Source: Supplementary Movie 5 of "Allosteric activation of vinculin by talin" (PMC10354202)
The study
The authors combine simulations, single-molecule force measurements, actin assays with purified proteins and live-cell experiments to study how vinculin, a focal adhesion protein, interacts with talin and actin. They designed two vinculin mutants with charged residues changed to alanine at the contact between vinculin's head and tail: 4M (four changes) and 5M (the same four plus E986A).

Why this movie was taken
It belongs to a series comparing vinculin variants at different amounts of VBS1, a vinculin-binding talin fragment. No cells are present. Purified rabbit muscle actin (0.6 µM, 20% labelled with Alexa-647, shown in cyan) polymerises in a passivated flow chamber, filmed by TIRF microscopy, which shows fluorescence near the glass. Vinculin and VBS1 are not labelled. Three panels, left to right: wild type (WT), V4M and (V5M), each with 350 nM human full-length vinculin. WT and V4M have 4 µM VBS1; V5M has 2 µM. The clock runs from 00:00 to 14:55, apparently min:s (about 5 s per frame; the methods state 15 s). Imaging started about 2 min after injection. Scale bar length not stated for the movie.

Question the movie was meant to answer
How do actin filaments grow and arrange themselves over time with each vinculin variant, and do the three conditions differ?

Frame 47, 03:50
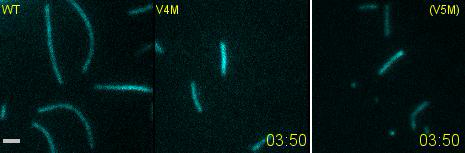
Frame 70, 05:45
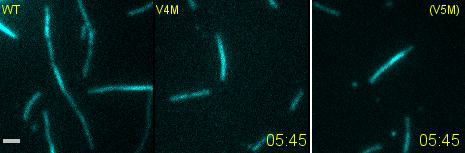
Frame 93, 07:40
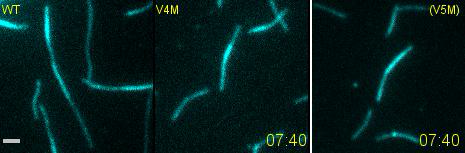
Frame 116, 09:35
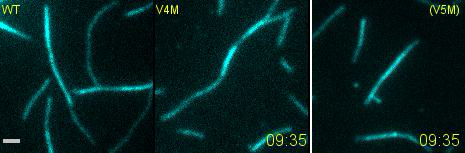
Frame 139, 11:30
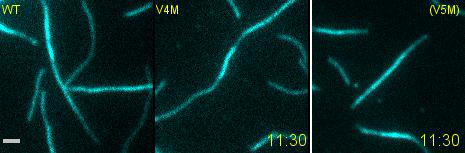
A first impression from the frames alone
The arriving V5M bundle lodges on an actin spot that had been fixed to the surface for about 8 minutes. A spot appears beside the main rod by 03:50 and stays in the same place through 11:30, never growing into a filament. When the bright bundle appears across the rod, its upper-left end lies on that position, and a bright patch remains there at 11:50, 11:55 and 12:20. The bundle also passes close to an older, fainter spot, and its other end lies near the lower bundle, which settled on a third bright spot by 06:25. The notes attribute the hold mainly to links at the steep crossing. Surface-attached actin or protein clusters are an alternative set of anchors, so the loop may owe its geometry to pinning as well as to vinculin crosslinks. That the spots hold the bundle is inference; the coincidence in position is seen.

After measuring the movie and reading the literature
Fixed surface specks sometimes pin actin bundles
In one recording, three of four tiny fluorescent specks stuck to the glass came to lie under bundle points that hardly moved, so part of the final loop's shape probably comes from pinning to the surface as well as from vinculin crosslinks.

Two decisive tests could not be run. Actin alone (Movie 1) shows no clear fixed spots, so there is no vinculin-free comparison, and vinculin is unlabelled, so the spots' content is unknown. Everything below rests on one V5M recording; Movie 4 shows the same one.

The observation itself holds, with one correction. A particle lands beside the main rod at 03:30 and stays without growing, apart from about 3 px of stage drift. The bright bundle that appears at 11:45 first lies 3 px below it and moves onto it within seconds to tens of seconds of movie time. The spot lies under an interior point of the bundle; the end projects beyond it, lengthens and swings.

The reader's proposed test favours pinning. In frames 144-163 sideways motion falls to 0.09 px at this spot (A) and 0.05-0.07 px at an older, fainter spot (B), against 0.7-0.9 px near the rod crossing. Resampling makes B secure (0.29 of the rest, 0.12-0.50) and leaves A unproven alone (0.70, 0.40-1.11). The tip hinges near A and not at the crossing, but the bundle also thins there, and following both over time did not separate the two.

Two other events agree. For ten frames before the bundle arrived, the rod's free end rested on B and its motion shrank toward the tip, a pattern unique among 55 windows although chosen after the fact. The lower bundle is quietest at spot D.

Much speaks against a simple rule that spots catch actin. Of 15 contact runs with four spots, three became lasting holds and one a temporary one; spot C held nothing in four. In Movie 2 two of three measured V4M spots do not hold filaments, and the third only matches the 95th percentile of controls. Some held points have no visible spot, and the rod became tied to the bundle where they cross, so a crosslink there is likely too.

The most likely account is ordinary: specks of labelled protein on imperfect passivation act as occasional anchors, together with crosslinks (about 70%). The text, Fig. 5, Supplementary Fig. 10 and the movie descriptions do not mention it. The nearest known result is that VBS1 spots placed on purpose recruit vinculin and immobilise bundles, while BSA spots give transient contacts. What remains is a caution: loop shape in this recording may partly reflect the glass. The published bundle ratios come from 1-h images and are not tested here.

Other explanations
- CROSSLINK AT THE ROD CROSSING AS THE SOLE HOLD: about 10%. Against: the bundle is quieter at B than near the crossing in frames 144-163. For a crosslink acting as well: the rod's lower part swung about 3 px before arrival and afterwards is held at the crossing.
- GENERAL STICKINESS OF THE GLASS, SPOTS COINCIDENTAL: about 15%. For: anchors without spots, failed contacts, Movie 2. Against: two spots under one bundle (0.0005 by chance, post hoc) and two different partners held at B.
- THINNING OF THE BUNDLE AT A: open for A only. Both the thickness step and the hinge stay within about 3 px of A in all four periods, so they cannot be separated. In frames 146-154 motion rises again on the thick side of A (0.52 px just outside A, 1.27-1.36 px 2-4 px inside), which favours a pin; in later periods this rise is small. It cannot explain B or D.
- SATURATION, DRIFT, SPLICING: about 2%. Two estimators agree on where the minima are; drift is shared and small.

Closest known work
- Nearest, PMC7682986 (opened by passages): VBS1 coated on glass spots recruits vinculin, and bundles start and are immobilised there; BSA spots gave limited non-specific actin recruitment and transient contacts. Same: surface spots that hold bundles. Differs: deliberate 3 µm patterns, labelled vinculin, Arp2/3 networks.
- PMC11532549 (opened by passages): talin-vinculin complexes non-specifically fixed on PLL-PEG associate with actin and release growing filaments. Differs: nucleation and capping, not pinning of bundles.
- PMC7384861 (opened by passages): talin and vinculin link actin to PIP2 membranes. Differs: no chance surface spots.
- PMC3281059 (abstract only): bundling keeps actin attached to nanofibres.
Left as new: only that accidental specks in this recording coincide with held points of bundles and may affect loop shape.

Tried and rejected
- Movie 4 V5M as a replicate: same recording.
- Bright patch on A as proof that the spot persists under the bundle: near saturation.
- Zero half-maximum motion at the rod crossing as real immobility of the bundle: the profile there runs along the rod.
- Overall rod swing as evidence of arrest: rejected, since at radius 28-40 frames 93-102 rank only 38, 32 and 13 of 56 windows; what is unusual is the damping toward the tip.
- Separating hinge from thickness step at A by following both over time: both stay put.
- Tip length after about frame 166 (merges with a neighbour) and the B tracker after frame 80 (jumps to the rod): discarded.

